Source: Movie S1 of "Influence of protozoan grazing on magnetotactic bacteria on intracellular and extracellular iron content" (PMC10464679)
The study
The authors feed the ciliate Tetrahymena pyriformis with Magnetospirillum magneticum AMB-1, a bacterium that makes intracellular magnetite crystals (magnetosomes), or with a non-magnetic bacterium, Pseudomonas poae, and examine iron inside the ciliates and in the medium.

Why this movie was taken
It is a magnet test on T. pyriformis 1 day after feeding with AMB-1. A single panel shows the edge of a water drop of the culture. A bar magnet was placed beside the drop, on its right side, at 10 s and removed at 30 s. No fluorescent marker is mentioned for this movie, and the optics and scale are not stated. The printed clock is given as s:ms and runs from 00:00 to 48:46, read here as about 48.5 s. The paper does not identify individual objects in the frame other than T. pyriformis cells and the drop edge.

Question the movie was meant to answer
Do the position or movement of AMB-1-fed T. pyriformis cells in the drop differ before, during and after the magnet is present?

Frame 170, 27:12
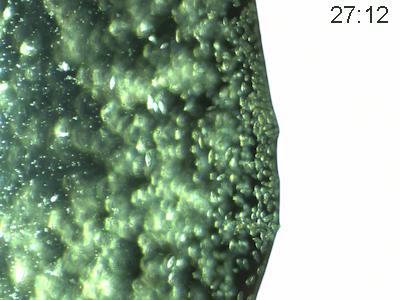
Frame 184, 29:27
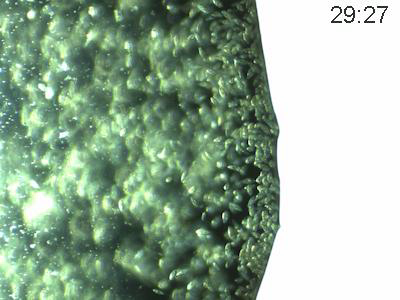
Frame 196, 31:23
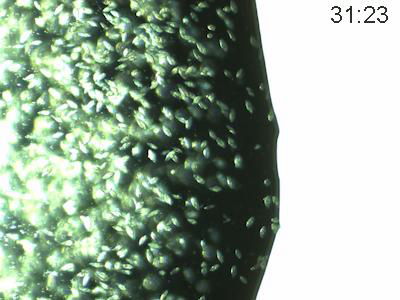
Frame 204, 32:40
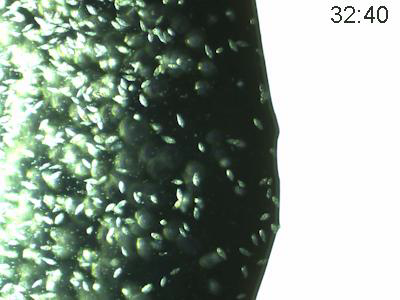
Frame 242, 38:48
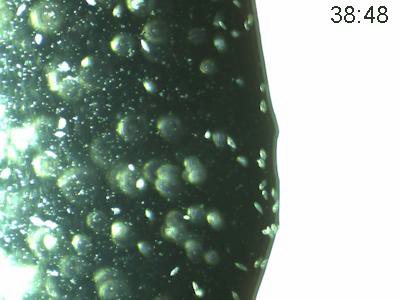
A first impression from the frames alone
At release the crowd changes depth: blurred swimmers are replaced by sharp cells in the plane of the specks, and the blurred state later returns. Seen: before and during exposure most interior ciliates are blurred discs while the fine specks are sharp. Between about frames 184 and 191 sharp, elongated cells appear over the edge-side half, and by frames 196-204 they extend deep into the interior. By about frames 226-243 blurred discs dominate again. Specks are sharp before and after and where visible between sharp cells, which argues against simple refocusing. Inference: release involves a coordinated vertical move as well as inward spreading. A dense crowd could slump along the floor like a gravity current, cells could make an avoidance response, or the departing magnet could pull them vertically. Tetrahymena is known to bias its swimming upward against gravity, which could restore the blurred layer later. Which surface carries the specks is not stated.

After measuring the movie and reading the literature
Sharp ciliates spread inward when magnet leaves
In one drop, sharply focused ciliates spread inward from the rim when the magnet was removed without any sign of refocusing, while some blurred objects stayed in place; whether the cells swam in from the in-focus rim or dropped from above could not be tested.

The decisive test is missing. This movie cannot tell whether the sharp ciliates that appear when the magnet is removed swam in from the rim or dropped from above. Links between frames are at chance just while the front passes (42 found, 42 expected), and a crowding test shows that the cell counter saturates, so numbers cannot settle it either.

What is seen, in one removal of one drop, is clear. Near 30 s a front of sharply focused cells starts at the rim and moves inward at 9.5-10.8 px per frame (12-17 at a lower threshold). Sharp detections go from 94 to 146 per frame and fall to 37 by frame 235. The scene then returns mostly to blurred discs.

Refocusing is unlikely. Several blurred discs stay nearly still through the film. In release, 4 of 13 sites are clear enough to match their earlier image at 0.92 or better, and 4 of 5 well-fitted discs keep their width within 2.1 px; one fit fails. Specks beside sharp cells remain sharp. Movie S2 has a sudden whole-field sharpening that is probably refocusing and looks different. So the first reader was right that focus did not change. But blurred cells are not simply replaced: about a third to a half of blurred discs counted afterwards are these fixed objects (9% by chance, small counts), while the rest are mobile and do return.

I favour sideways arrival at about 50%. The rim crowd was already in focus, the change begins there, and from frame 195 cells move leftward in 20 of 30 and 42 of 56 aligned links. Against this, their median leftward speed is only 5-7 px per frame, slower than the front, so faster cells or sharpening in place must contribute. Descent remains at about 27%. A sloping-surface geometry that would help my reading is not significant over all 11 sites before the magnet (rho 0.23-0.30). Steering by the moving magnet is untested; the paper's equal north- and south-seeking cells that turn on reversal make it plausible.

The paper prints the sharp stage in Figure 1A iv and says nothing in the text read of depth; Figure 3 shows percent magnetic cells only. Nearest known work is accumulation of T. pyriformis at floor and air surface (PMC8622496). New here is one front after release, with its cause open.

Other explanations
1. Interior blurred cells descend into the speck plane, about 27%. For: surplus detections; front faster than the median leftward cell speed. Against: the change starts at the rim; at least 4 isolated stationary discs keep their blur. Not excluded.
2. Departing magnet steers cells, about 12%, can combine with the others. For: common up-left drift; the paper reports equal north- and south-seeking cells that turn 180 degrees on reversal, so a flip in hand would send the gathered half inward. Untested: magnet path unrecorded.
3. Dense crowd slumps as a gravity current, about 8%. For: inward spread. Against: in late frames links aligned with the cell axis exceed chance (49 against 9, frames 206-216); stationary objects hold place, though they may be pinned. No flow tracer; early frames untested.
4. Refocus or stage change, about 3%. Against: moving front, specks sharp, disc blur unchanged in 4 of 5 good fits. The brightness break at frame 155 comes 5 s earlier.

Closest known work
Nearest opened: PMC8622496 (passages): T. pyriformis accumulates on the floor and under the air-liquid surface. Same: two occupied depths. Left as new: a sharp-cell front after release of a magnetic crowd, seen once.
PMC3794946 (passages): Tetrahymena trapped at a droplet's water-air surface for tens of seconds. A possible identity for the stationary discs; not shown here that they are trapped cells.
PMC6284593 (passages): ciliates slide on solid walls. Differs: no crowd, no magnet.
PMC7419309 (abstract only): field-driven plumes of magnetotactic bacteria. Differs: bacteria, field on.

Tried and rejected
Speck correlation as focus test: confounded by covering cells. Blob sizes: medians stay 7-11 px, uninformative. Ensemble correlation: weak peaks, so direction only. Linking before frame 195: chance level. Cell conservation: detector saturates, cannot decide. Sloping-surface geometry: not significant over all 11 sites before the magnet. Earlier wording that front and cells share one speed withdrawn: 12 px/frame was total speed, not its leftward part. Earlier claim that the surface discs are trapped cells reduced to possible. Searches found no closer paper.

